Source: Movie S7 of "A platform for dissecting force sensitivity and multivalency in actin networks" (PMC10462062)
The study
The authors build actin networks from purified proteins, without cells, to ask how myosin force and network geometry affect actin-binding proteins. Engineered capping protein complexes link pairs of actin filaments by their plus ends; myosin-5, patterned in stripes on a coverslip, pulls on them when ATP is present. The protein tested is dimeric human αE-catenin ("full-length", residues 56-906, HaloTag-labelled with JF646).

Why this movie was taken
It follows one large network, with ATP and α-catenin, for segment-by-segment analysis. TIRF microscopy; dark means signal. Left: F-actin (fluorescent phalloidin). Middle: α-catenin. Right: F-actin averaged over successive periods, each numbered at top right. The myosin stripes lie just outside the left and right edges. The printed clock runs from 00:00 to 17:44, apparently min:s, so about 4 s per frame (the methods state imaging every 2 s). Scale bar 2 µm.

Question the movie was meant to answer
How are F-actin and α-catenin distributed across the network's segments, and does either distribution change over time?

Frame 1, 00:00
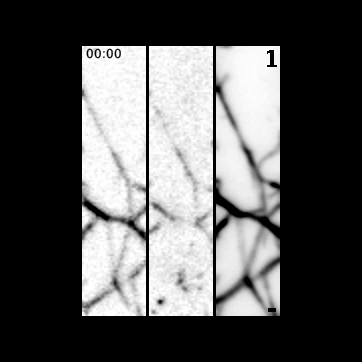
This is a cell-free actin network suspended between two stripes of myosin-5, which lie just beyond either side of the field. Engineered capping protein complexes join filaments by their plus ends. Surface-bound myosin-5 steps toward plus ends and so drives each filament minus-end first; when paired filaments engage opposite stripes, ATP hydrolysis should pull against their linkage and put the segments between under tension. Into this network goes dimeric αE-catenin, which in cells couples cadherin–β-catenin to actin at adherens junctions. Other work shows that it binds actin cooperatively, that load can strengthen its binding, and that its dimer can bundle filaments. The test is whether it follows actin amount, force or local geometry, and whether that pattern lasts.

At the start the network is already assembled and very uneven: a heavy bundle spans the gap, while thinner strands meet it or converge on a node below. Most strands are straight, consistent with tension, though force is not measured here. α-Catenin is already bound, but not in proportion to actin: it marks the faint long upper strand clearly, is weak along much of the heavy bundle, and forms clumps around the lower node. Filament number alone therefore probably does not set its binding; filament spacing, polarity or load could contribute.

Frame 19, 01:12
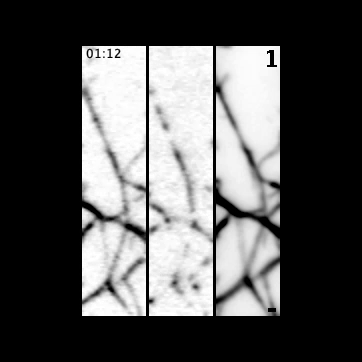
The network's lower half is drawn toward the left-hand stripe and loses one connection on the way. An α-catenin clump on the lower node's left-hand strand already creeps that way in the first frames. Between 00:36 and 00:48, the short branch joining the heavy bundle's right-hand junction to the right stripe disappears from both the F-actin and α-catenin images. By 01:12 the bundle's bend has moved about 1.3 µm left and the lower node nearly 2 µm, about half of that after 01:00, while the upper strand's far end stays near its stripe. Loss of the branch would leave leftward myosin-5 pull less opposed, but the creep began before it, so that pull may itself have detached the branch. The branch could also have merged into the bundle or left the TIRF field.

α-Catenin rises on the upper strand as F-actin also strengthens there, so added filaments or the strand settling closer to the glass could contribute. It builds up as patches, with a persistent gap where actin is continuous, as expected if binding is cooperative or follows local filament arrangement. A small focus forms at the heavy bundle's bend, and a sharper one appears between 01:04 and 01:08 beside the lower node, where a neighbouring strand becomes kinked.

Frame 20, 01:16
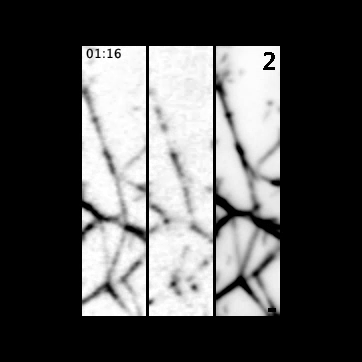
The upper strand springs straight as its side connection toward the right-hand stripe gives way or slackens. At 01:12 that side branch held the strand in a kink. By 01:16 the link has faded, and the strand's middle has moved roughly 1 µm left into a nearly straight line between its far end and the heavy bundle, both almost stationary. A shift completed within about 4 s fits a strand under tension suddenly losing a sideways pull. The F-actin average now switches to period 2 and still shows a thin link there, so partial loss or later reattachment is possible; its other differences pool many frames and are not changes at this instant.

α-Catenin moves with the strand, keeping its patches and the gap between them, so the pattern belongs to the filaments rather than the glass. Changed geometry, and probably load, has not visibly redistributed it yet. Binding elsewhere is essentially unchanged.

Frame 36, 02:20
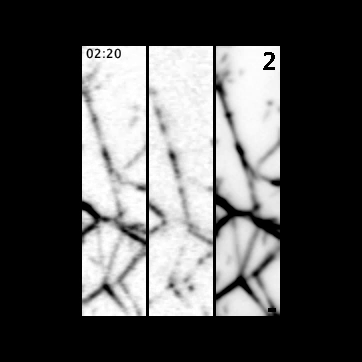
The heavy bundle's right-hand arm unzips into two strands, showing that it was made of separable filament sets and not one uniformly crosslinked cable. It is still compact at 01:36, starts to open by 01:48, and has become a clear fork by 02:08, while its junction creeps roughly 1 µm left. Myosin-5 probably pulls the sets toward different points on the right stripe.

α-Catenin follows mainly the lower strand of the fork and leaves the upper one almost bare, so neighbouring filaments in one bundle differ in occupancy. That fits local cooperativity, or a difference in load or spacing. It also strengthens along the left-hand arms up to the focus at the bend, while the bundle's middle remains poorly labelled.

The upper strand keeps its patches and its straighter course. Its side link meets it again from about 01:28, so the loss at 01:16 was brief: the link slackened or came off and rejoined. Rejoining does not restore the earlier kinked position, so it probably carries less pull than before. Below, a strand now reaches the right edge with only patchy α-catenin.

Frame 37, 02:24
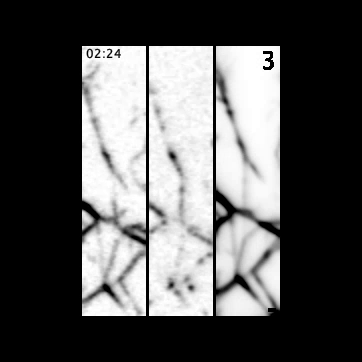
The upper strand's connection to the right-hand stripe now fails outright, and that part of the network relaxes within about 4 s. The strand ends in a free tail, while the stripe-side piece curls into a faint arc, as expected of filaments that have lost tension. The new period-3 average also shows the tail without the side link, so this is not flicker.

The strand's lower connection to the heavy bundle survives, but its F-actin is much fainter. Its foot shifts about 1.5 µm left, away from the right-hand arm, and the strand is now kinked. Filaments probably separated at this junction, although some may have left the TIRF field.

α-Catenin stays along this faint connection and is barely detectable on the brighter tail, again showing that actin amount does not set binding. Load on the surviving connection could explain this, but the side link was already poorly labelled before it broke, so loss of force need not have stripped α-catenin. Patches higher on the strand persist.

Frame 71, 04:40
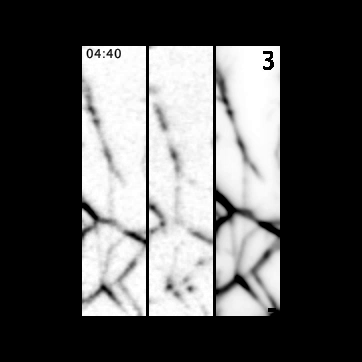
The heavy bundle loses filaments from its middle as the upper strand's connection fails, and the network then settles. Between 02:24 and 02:40 a spur curls off the middle, near the upper strand's foot, and F-actin at the thinnest point between bend and right-hand arm falls by about half, recovering little by 04:40. Filaments that had bridged this stretch probably came free with the connection. The fork in the right-hand arm meanwhile closes almost completely by 02:48, so the earlier unzipping was largely reversible; loss of the upper strand's pull may have let both filament sets align. The detached stripe-side arc fades by about 03:30. Below the bundle, a thin strand to the lower node changes from straight to bowed, suggesting that it is slack.

α-Catenin keeps its map while amounts shift. On the upper strand's lower connection it drops by nearly half around 03:00–03:28, then recovers by about 04:20, while F-actin there stays nearly constant and upper patches change less. Occupancy can therefore rise and fall without a matching change in actin; altered load or filament packing could explain it. The gap between patches, the bundle's middle and the free tail remain poorly labelled, and the foci around the lower node barely move.

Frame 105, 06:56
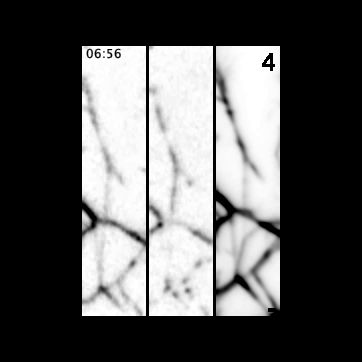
The network rearranges around the heavy bundle within about half a minute. The slack strand from its right-hand arm to the lower node stays bowed until about 05:28 and is gone by 05:48; one straighter strand then runs from the bundle's bend to the node. The slack strand probably detached, or slid along the bundle and zipped onto the faint strand already there. The averaged image does not report this, because it is unchanged when its label switches to 4. Between about 05:40 and 05:56 the upper strand's lower connection also moves toward the bend, by up to 1 µm at its foot, and the bundle's depleted middle regains F-actin by about 05:20.

α-Catenin responds at two new places. At 05:48 a focus appears at the free tail's tip, and by 06:08 it is nearly as strong as the bend's; F-actin at the tip also peaks, so the tip may have settled on the glass or gathered filaments. It then weakens but persists. At the bend, α-catenin concentrates into a sharp focus that gains about a quarter from 05:56 to 06:56, where F-actin also thickens. On the lower connection α-catenin stays steady, apart from brief dips, while F-actin remains faint. Higher patches are weaker by 06:56, but F-actin also dims there, so this is not evidence of selective unbinding.

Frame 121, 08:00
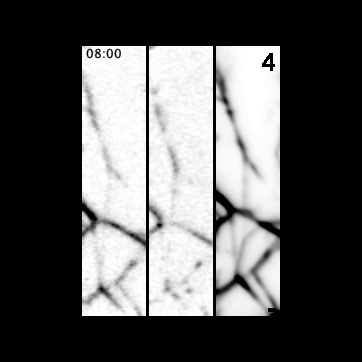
The network mostly holds its shape, but α-catenin moves in opposite directions at two junctions. On the upper strand's lower connection, α-catenin falls sharply between 07:08 and 07:12 and then fluctuates at about two thirds of its earlier level through 08:00. F-actin there dims by a similar fraction on average, so filaments leaving the strand or lifting from the glass could account for most of the fall. A brief return of F-actin at 07:40 without α-catenin hints at some unbinding but is a single frame.

At the heavy bundle's bend, α-catenin keeps rising. By 07:40 the lower left-hand arm has thinned where it meets the bend, perhaps because filaments slid out or peeled away, yet the α-catenin focus there is slightly stronger than at 06:56. Added actin therefore cannot be all that sustains it; tight local packing or cooperative retention is plausible.

The focus at the free tail's tip weakens. The strand from the bend to the lower node intermittently resolves into two, clearest at 07:48, supporting the earlier zipping idea. Foci around that node stay in place.

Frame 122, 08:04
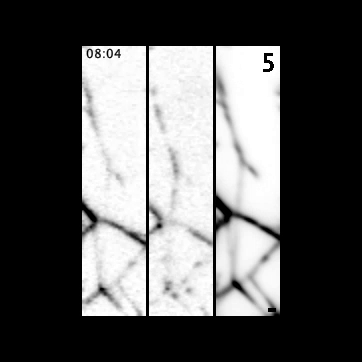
The network itself barely changes in these 4 s; what changes is the average, which now pools period 5 and shows the arrangement the network has settled into. The previous averaged image dated from period 3, since it had stayed the same under label 4, so the comparison spans several minutes. The heavy bundle's right-hand arm averages to one narrow line, without the offset paths of the older image, so its filament sets stay together. The bowed strand is absent, confirming that its loss outlasts momentary flicker.

Two faint paths now converge on the lower node, one from the bend and one from just beside it. The second lines up with the upper strand's lower connection across the bundle, so some filaments may run continuously from the upper strand to the node; a strand shifting during the average could look similar. The lower left-hand arm and several strands average fainter, suggesting less actin, unless display scaling differs.

α-Catenin keeps its map: patches on the upper strand, the bend focus and the right arm's outer half, with little near the bend along that arm.

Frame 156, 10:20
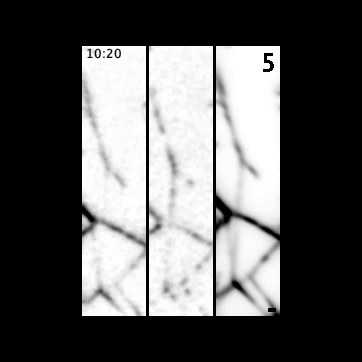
The network holds its connections for over two minutes while α-catenin redistributes on it, without a visible break or large movement. The sharp focus at the heavy bundle's bend stays strong until about 09:04, falls by about a third by 09:36 and recovers little. F-actin in the lower left-hand arm also dips around 09:30, though by less and reversibly, so filament movement explains only part of the loss. Net unbinding is plausible; lost load or looser filament packing could cause it.

On the upper strand's lower connection, α-catenin reaches a low until about 08:48, then roughly doubles by 09:12. F-actin rises with it at first, but by 10:20 F-actin is barely visible again while α-catenin is still clear. The earlier drop was therefore reversible, a fluctuation more than a lasting loss.

The α-catenin focus at the free tail's tip strengthens again, clearest around 09:28, with little along the tail itself. The tip stays within about 0.3 µm, so it is probably held by the glass and the tail could carry some load. Local filament arrangement or actin gathered at the tip could equally favour binding there. The right-hand arm straightens, and its α-catenin now extends faintly closer to the bend.

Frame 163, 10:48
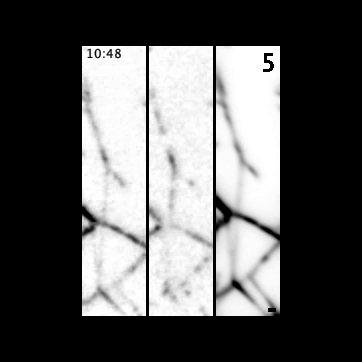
The network keeps all its major connections, and most changes over these 28 s are flicker. The clearest adjustment is beside the lower node: the strand descending from the right-hand arm's outer end straightens between 10:24 and 10:32 and reaches closer to the node, while the parallel strand leaving its kink fades. Filaments there probably shifted or slid against one another, but by 10:48 the strand is blurred again, so the rearrangement may not last.

On the upper strand's lower connection, F-actin becomes visible again, most clearly at 10:36, while α-catenin stays about level or slightly lower. Height above the glass should brighten both together, so added or realigned filaments are a likelier cause of the F-actin gain, although single-frame signals are weak. The connection lines up roughly with the strand continuing below the bundle, which again hints at shared filaments.

α-Catenin otherwise keeps its map, including the bend, the free tail's tip and the gap between upper patches.

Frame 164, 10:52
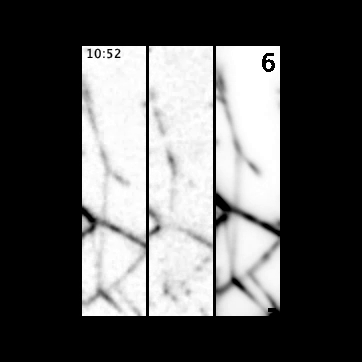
The network keeps its connections over these 4 s, and the switch to the period-6 average gives the clearer view of its structure. The lower left-hand arm still reaches the heavy bundle's bend, but averages much thinner at the contact. Few filaments probably span that contact now, the rest having slid or peeled back, although small movements could blur the join. α-Catenin stays concentrated there in the live image, so local packing or retention still explains its focus better than actin amount.

Two faint strands now average as a narrow V above the lower node, one from beside the lower arm's tip and the other in line with the upper strand's lower connection. This strengthens the case for two separate filament sets and for shared filaments across the bundle. The kinked path beside the node also persists, so the brief straightening near 10:32 probably did not last. The whole average sits displaced from the previous one, but the live network shows no matching jump, so this is not motor pulling.

α-Catenin otherwise keeps its map; its fainter signal at the tail's tip is within flicker.

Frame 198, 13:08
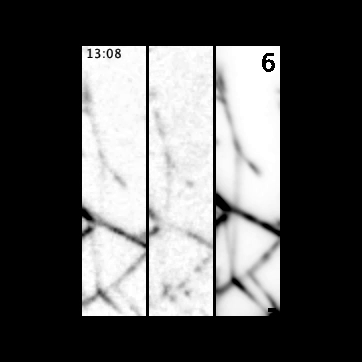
The heavy bundle's lower left-hand arm now largely separates from the bend, while the upper strand slackens or loses filaments. The arm's contact thins by about 11:08 and then stays mostly open. At 13:08 the arm ends just short of the bundle, so its filaments probably slid out or peeled back. The α-catenin focus sits on the arm's tip, which refines my earlier "bend focus": much of it belonged to the arm. It keeps about the same strength as most of the contact is lost, so pull across the bend is unlikely to be its main support.

The upper strand shifts about 1 µm left near its kink and dims, especially after 12:24, until its lower connection almost vanishes in F-actin. α-Catenin still traces that connection, though its higher patches fade and the gap between them is less distinct. Losing filaments or lifting from the glass could explain the shared dimming, but not the mismatch with the tail, which stays brighter in actin with α-catenin mainly at its tip. The right-hand arm's outer end also opens slightly around 12:24.

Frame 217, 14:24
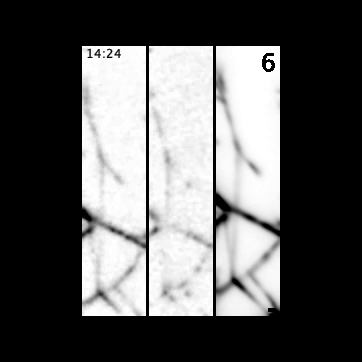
The strand between the heavy bundle's right-hand arm and the lower node loses its straight upper link and alternates between two states. It is straight and reaches the arm at 13:20, but from about 13:28 to 13:44 its upper end stops short. The link is visible and bowed from 13:48 to 14:04, missing again at 14:08–14:12, and bowed again by 14:16. The bow suggests slack; a slack upper part moving in and out of the TIRF field would explain the switching, although it could be detaching and rebinding. The arm's outer end also stays slightly open, so filaments sliding or splaying there may have slackened the strand. One α-catenin patch persists along the strand's middle, while signal higher up comes and goes with the link itself, so this looser geometry has not cleared the protein.

The upper strand and its lower connection are again visible in F-actin at 14:24, so much of the dimming I attributed to slackening or filament loss was reversible. α-Catenin there fluctuates but returns in its familiar patches. The lower left-hand arm remains mostly separated from the bundle, with its α-catenin focus still on the tip.

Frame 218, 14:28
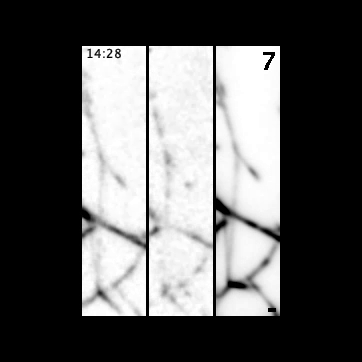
The live network barely changes in these 4 s: the strand from the heavy bundle's right-hand arm stays bowed, and the lower node still sends out its strand parallel to the kinked one. The new period-7 average, however, shows a different junction. A short, thick bundle runs sideways from the node to the kink, and the separate parallel path is gone. Since the live image still has the old arrangement, the average presumably pools later frames, so this rearrangement is not yet an observed event. Filaments from the two strands probably zip together there, although its cause cannot be read from an average.

The average also leaves the lower left-hand arm clearly short of the bundle, supporting lasting separation. Live α-catenin stays on that arm's tip. It also persists at the free tail's tip, where the live F-actin is denser than along the tail, so actin amount may contribute there more than I suggested. Other α-catenin changes are within flicker.

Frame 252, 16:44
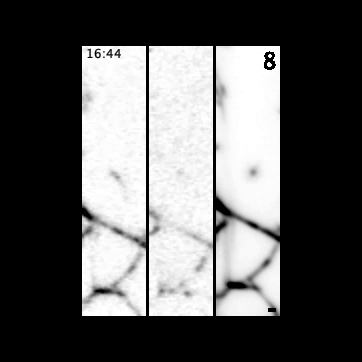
The upper strand leaves the network in one abrupt failure. F-actin still shows it at 16:00, but by 16:04 its middle and lower connection are gone from both channels, and from 16:08 a remnant lies beside the left stripe and shrinks by 16:44. In the 16:00 frame, α-catenin marks only the lower half, already swung about 1 µm left while F-actin is in its old place. The two channels were probably imaged in turn as the strand gave way at its upper part. α-Catenin was still on the strand as it recoiled, and a focus remains on the remnant by the stripe, so failure did not clear it first. An isolated tail fragment remains and changes angle while barely travelling, as expected if it is tethered to the glass. The strands below the bend also fade, consistent with shared filaments.

Earlier, at the lower node, the average's prediction is realised: the parallel strand fades between 14:32 and 14:40 as a thick sideways bundle builds toward the kink, largely complete by 15:00, and stays joined. α-Catenin labels this dense actin only moderately, with a focus at the kink. It persists around the bend, where it now forms an arc reaching the lower arm's tip, and on the right-hand arm.

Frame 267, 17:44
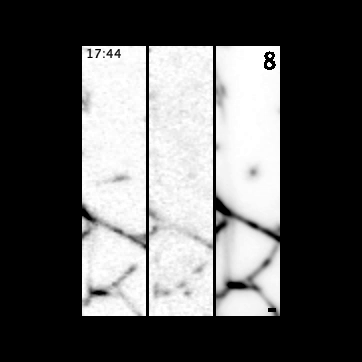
The network ends with its main bundle intact but its right-hand arm opening again. From about 17:24 a second filament set splays off its outer end, forming a clear wedge by 17:44, while α-catenin stays on the lower set, as in the first fork. The strand below loses and regains its upper link repeatedly, so its absence now need not mean detachment.

At the lower node, the dense bundle shortens by 17:12 as actin toward the kink fades, yet the α-catenin focus there remains. The actin fragment above swivels about a nearly fixed point, so it is tethered but probably bears little steady load; α-catenin still marks it intermittently. A faint strand below the bend returns, and an α-catenin-bearing remnant by the left stripe briefly lengthens at 17:36, so part of the fading I attributed to loss was reversible.

Overall, α-catenin remains segment-specific and only loosely tied to actin amount. Local filament arrangement probably matters; force may too, but these frames cannot separate them.

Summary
Surface-bound myosin-5 at two stripes probably tensions plus-end-linked filaments across the gap, so the network changes by abrupt loss of connections, with slower sliding and zipping. It creeps left from the start, and a branch to the right stripe disappears by 00:48. The upper strand's side link comes off briefly at 01:16 and fails at 02:24, leaving a tail and stripping about half the F-actin from the bundle's middle. The bundle's right arm forks by about 02:08, closes by 02:48 and reopens at the end. The slack strand below it is lost by 05:48. The lower left-hand arm separates from the bend after about 11:08. Strands at the lower node zip together between 14:32 and 15:00, and the upper strand breaks away between 16:00 and 16:04. α-Catenin rides with the filaments, in patches that fluctuate but mostly recur in the same places. New foci also appear, beside the node at 01:08 and at the tail's tip at 05:48. Total F-actin falls by about half from 02:00 to the end, and α-catenin falls nearly as much; bleaching, filament loss or lifting from the glass could contribute.

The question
The movie answers this partly. Both distributions are uneven, and they differ. F-actin concentrates in the heavy bundle and lower node, whereas α-catenin favours the upper strand, its faint lower connection, the bend and the right arm's outer half, leaving the bundle's middle and most of the tail poorly labelled (00:00, 02:24, 08:04). F-actin changes mainly when connections rearrange, as averages 1, 2, 3, 5, 6, 7 and 8 show; the image labelled 4 is unchanged from 3, so it gives no separate view. α-Catenin's pattern mostly persists on surviving segments, but its amounts vary, sometimes without matching actin changes: it dips and recovers on the lower connection (03:00–04:20), and rises then falls at the bend (05:56–09:36). The final frame shows it still on the bundle's arms and lower node after the upper strand's loss. Force is not measured here. In the companion movie S6, α-catenin on actin between stripes roughly doubles within five minutes of ATP addition while actin stays level; that fits activation by force across a population but does not rank these segments by load.

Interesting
1. Neighbouring filament sets in one bundle differ in α-catenin: the lower side of the fork is labelled and the upper nearly bare (02:08–02:24), and this recurs at 17:44. Polarity, spacing or unequal load could explain it. I am fairly confident of the difference, not of its cause. Bundles of defined polarity, with and without ATP, would test this.

2. α-Catenin remains on strands that look detached or recoiling: the lower arm's separated tip keeps its focus (11:08–13:08), and the upper strand still carries it as it swings away (16:00). Cooperative binding or bundling may retain it after load falls, although the recoil lasts only seconds. Confidence is moderate, because slackness is inferred from shape. Severing strands by laser while tracking single α-catenin molecules, and comparing monomeric α-catenin, would help.

3. α-Catenin on the upper strand's lower connection halves and recovers twice, around 03:00–03:28 and 07:12–09:12. F-actin stays nearly level the first time but falls and returns with it the second, so only the first dip suggests gain and loss on unchanged filaments. Weak signals and focus make this tentative. A second, force-insensitive actin binder imaged simultaneously would control for height and filament number.

